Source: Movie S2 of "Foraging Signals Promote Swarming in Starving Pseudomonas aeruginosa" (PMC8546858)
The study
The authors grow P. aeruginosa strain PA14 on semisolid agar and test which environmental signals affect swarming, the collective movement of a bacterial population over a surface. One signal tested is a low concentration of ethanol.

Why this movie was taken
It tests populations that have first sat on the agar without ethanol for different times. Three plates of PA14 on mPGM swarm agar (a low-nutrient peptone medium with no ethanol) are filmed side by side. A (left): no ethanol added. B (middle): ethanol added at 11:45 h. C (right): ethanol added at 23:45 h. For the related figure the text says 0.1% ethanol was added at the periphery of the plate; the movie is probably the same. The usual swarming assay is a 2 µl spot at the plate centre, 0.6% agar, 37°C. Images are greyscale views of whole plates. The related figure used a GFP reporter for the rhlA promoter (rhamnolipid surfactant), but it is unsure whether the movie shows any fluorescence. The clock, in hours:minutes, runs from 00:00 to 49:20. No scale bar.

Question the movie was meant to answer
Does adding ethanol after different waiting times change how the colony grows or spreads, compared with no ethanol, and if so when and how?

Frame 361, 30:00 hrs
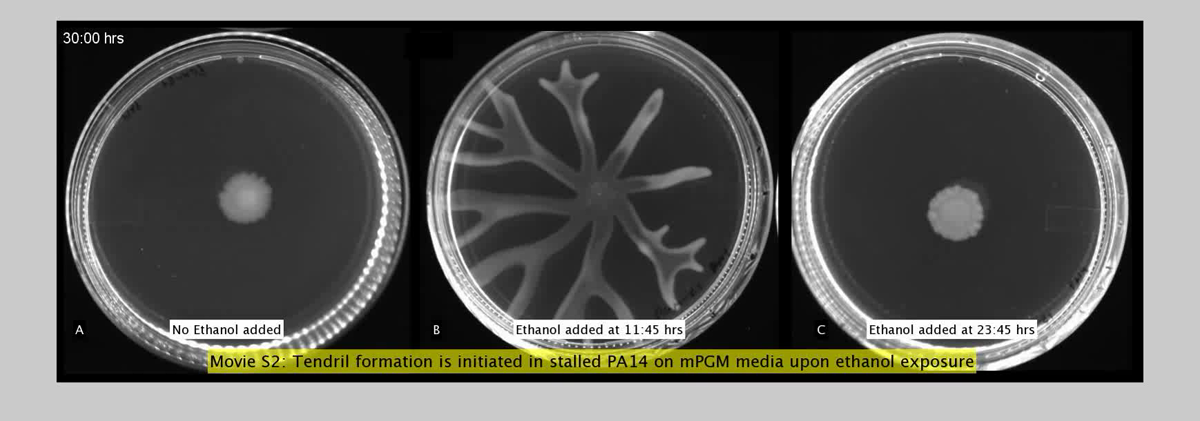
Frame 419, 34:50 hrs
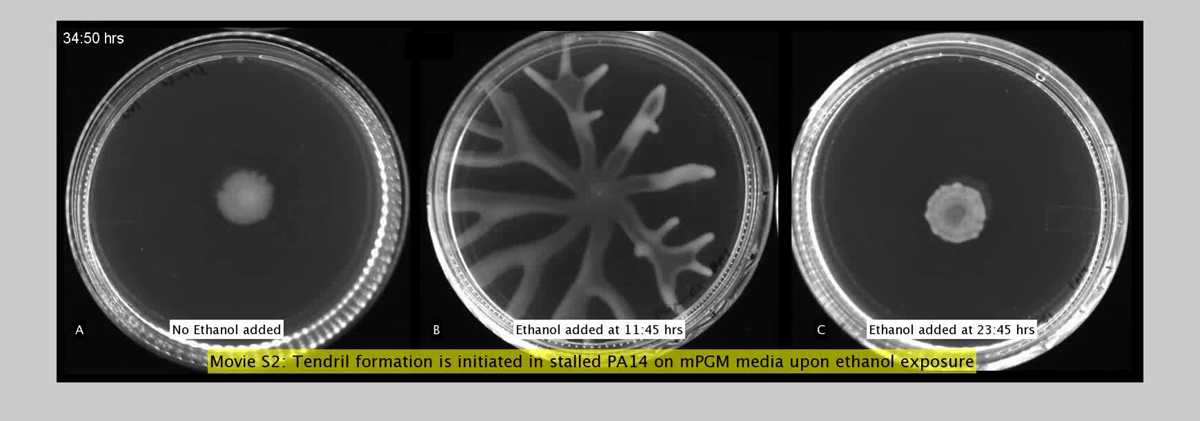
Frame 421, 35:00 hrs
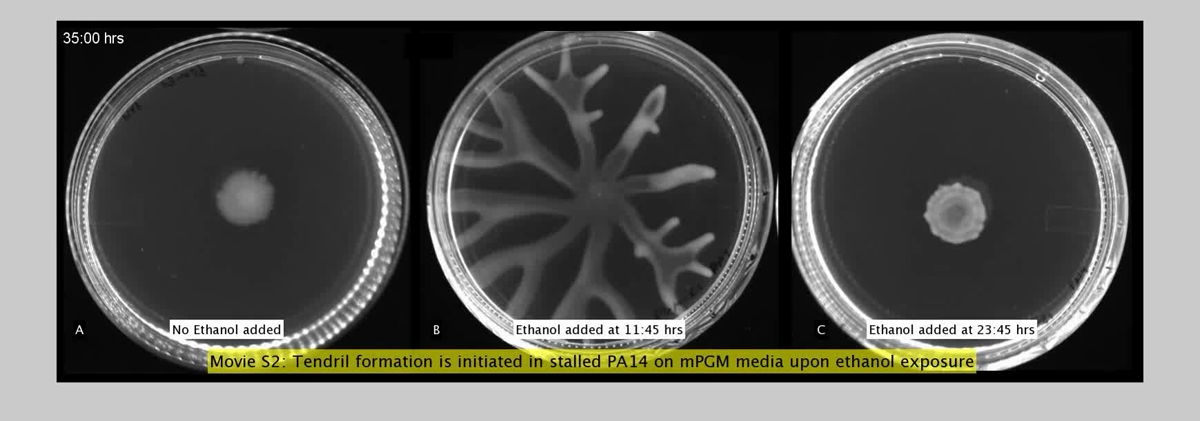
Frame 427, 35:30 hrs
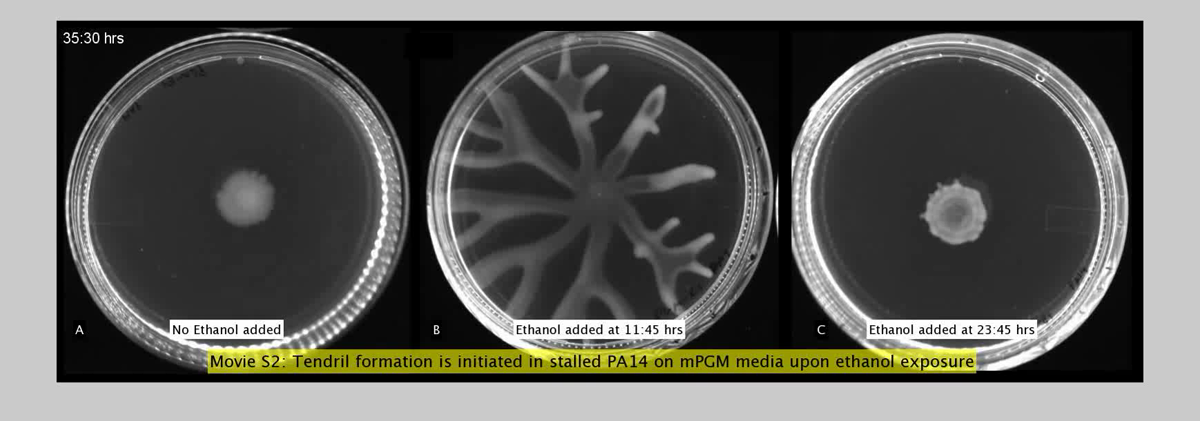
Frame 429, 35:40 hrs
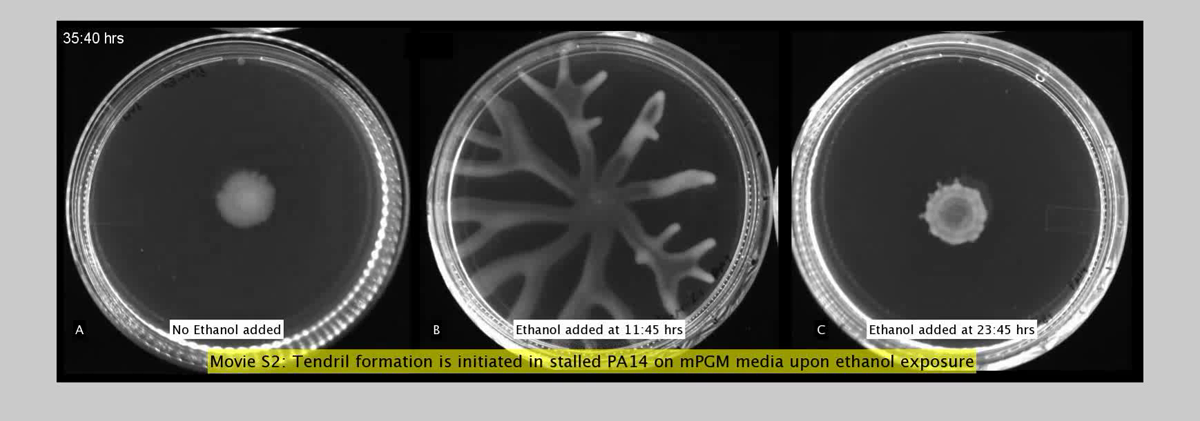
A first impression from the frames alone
Both swarms may lose speed at a similar time after ethanol, about 18 h, rather than at a similar time after budding. Frames and earlier measurements: B's free, slow tips have fallen well below their earlier pace by 30:00, about 18 h after ethanol. C's earliest leader has almost stopped by 41:50, also about 18 h after ethanol, although C had swarmed for only about 6 h and B for about 15 h. Inference: a finite ethanol window, set by consumption or evaporation, could end spreading. C's short tendrils would then follow from spending most of that window before breakout, not from weaker cells. This is an alternative to intrinsic ageing or drier agar as the reason C stalls.

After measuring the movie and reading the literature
In one swarm, old and new branches stop together
In one plate given ethanol, all 7 swarm branches that were still free of the wall stopped within 2.7 hours of each other, about 19 to 22 hours after the dose, although some had been advancing for 17 to 19 hours and others for only 4 to 12; nobody has tested whether ethanol running out is the reason, and swarms in another movie were still moving fast at 24 hours.

Tests first. That ethanol runs out has not been tested: nobody re-dosed a stopped swarm, measured ethanol or opened an undosed plate as a control. The test available here went against a fixed window: in Movie S1, with ethanol in the agar from the start, 11 of 11 measurable tips still advance at 6.3-17.4 px/h between 22 and 23.9 h. Five of them had begun to slow, and that movie ends about 14 h after budding, so consumption by a large colony survives.

The first reader proposed that both dosed swarms lose speed about 18 h after ethanol. That is partly right. Nine of C's 12 tips stop at 16.2-18.1 h, but three continue to 22.7-24.9 h. B at 18 h is slowed, not stopped, and its young buds are near full speed. Medians on the ethanol clock are 21.7 h (B) and 17.6 h (C), 4 h apart. Counted from first movement (16.5 and 7.2 h) or by plate age (33.4 and 41.4 h) they lie 8-9 h apart. Ethanol time is the nearest clock, with one plate per dose.

The firmer result is in B. Seven of 7 tips still free of the wall, four main tips and three side buds, stop at 19.2-21.9 h, although they had been moving for 4.5-18.9 h. The result is stable to threshold and path width; a lower speed limit widens the range to 4 h. All seven lie in the N-to-SE sector, because other tips had reached the wall. So in that sector something shared, more than each tendril's age, seems to end fast spreading. Against this, the four main tips fade over 10 h, have similar running times and stop near the wall; and the two latest buds ran 4.5-7.2 h, much like C's tendrils. A short life for late tendrils is thus not excluded.

After the stop, fronts creep at about the rate of undosed colony A and tendrils thicken: growth continues. Ethanol consumption, drying since the lid was opened, and nutrient use all fit.

The paper reports induction and readiness up to 36 h, not stopping; Fig. 7A shows smaller swarms after longer waits at 12 h, before these stops. The nearest opened general work, resource-limited expansion and agar wetness, makes a limited spell ordinary in kind. New is only the common stop of tips of different age, in one plate.

Verdict: observation partly confirmed; cause cannot be told; the universal 18 h window is not supported.

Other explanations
1. Drying counted from lid opening: dosing and lid opening coincide in B and C, and A has no visible mock handling, so this cannot be told from an ethanol clock. About 20%.
2. Nutrient use or self-inhibition by the swarm: B covered about 40% of the measured area by 20 h, C about 14% at 18 h, so not simple coverage; C's older colony may have used more first. Continued thickening argues against complete starvation. About 25%.
3. Tendril ageing: B's 4 main tips run 16.5-18.9 h, a tight range that fits ageing; the 3 buds (4.5, 7.2, 12.4 h) do not, unless late tendrils are intrinsically short-lived, as C's 7.2 h median would allow. About 15%.
4. Nearness to the wall: 4 of 4 free main tips of B stop at 121-131 px from plate centre (wall about 145), in favour; 3 of 3 buds stop at 81-86 px and C's tips at 50-70 px from their colony, against. West tips crossed to the wall without slowing. May contribute to main tips; under 10% as sole cause.
5. Chance match between two plates, or plate handling: n = 1 plate per dose; not excluded, overlaps the rest.
6. Tracking artefact: stops are stable to threshold and path width and precede the frame-428 jump. Under 5%.

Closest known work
Nearest: PMC8546858 (opened), the same experiment; it reports induction and, in Fig. 7A, smaller swarms after longer waiting. Left as new: the timing of the stop, and that 7 of 7 free tips in one plate stop together whatever their age.
PMC6491038 (opened, passages): theory; swarm expansion steady with plentiful nutrient, biofilm growth transient on depletion. Same kind of resource limit; no ethanol, no stop clock.
PMC3110244 (opened, passages): water availability and over-drying affect swarming; supports the drying rival.
PMC10327653 (opened, passages): P. aeruginosa tendril tips and surfactant front move together (r = 0.99); no arrest time found.
PMC10540860 (opened, passages): review; nutrient gradients and depletion in models; no common arrest found.
PMC10333789 (opened, passages): only cites ethanol as inducing swarming.
Abstracts only: PMC10655227 (ethanol evaporates from cell cultures), PMC7963483 and PMC9200279 (swarm-to-biofilm transition in Bacillus). Eight searches in all.

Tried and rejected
Automatic geodesic paths cut across tendrils. Contiguous-brightness fronts failed where centres darken. Unregistered B maps show false late growth from the 428 jump. Straight radial lines in C mixed neighbouring tendrils; replaced by a polar front. B's SEs tip dropped as near the wall, Nmid and west/south tips dropped as ending at path end or wall. S1D NE dropped for edge glare. Smoothed S1 speeds near the end of the record replaced by raw positions. Shared 18 h stop rejected. 'Plate-wide' in B narrowed to the N-to-SE sector actually counted.

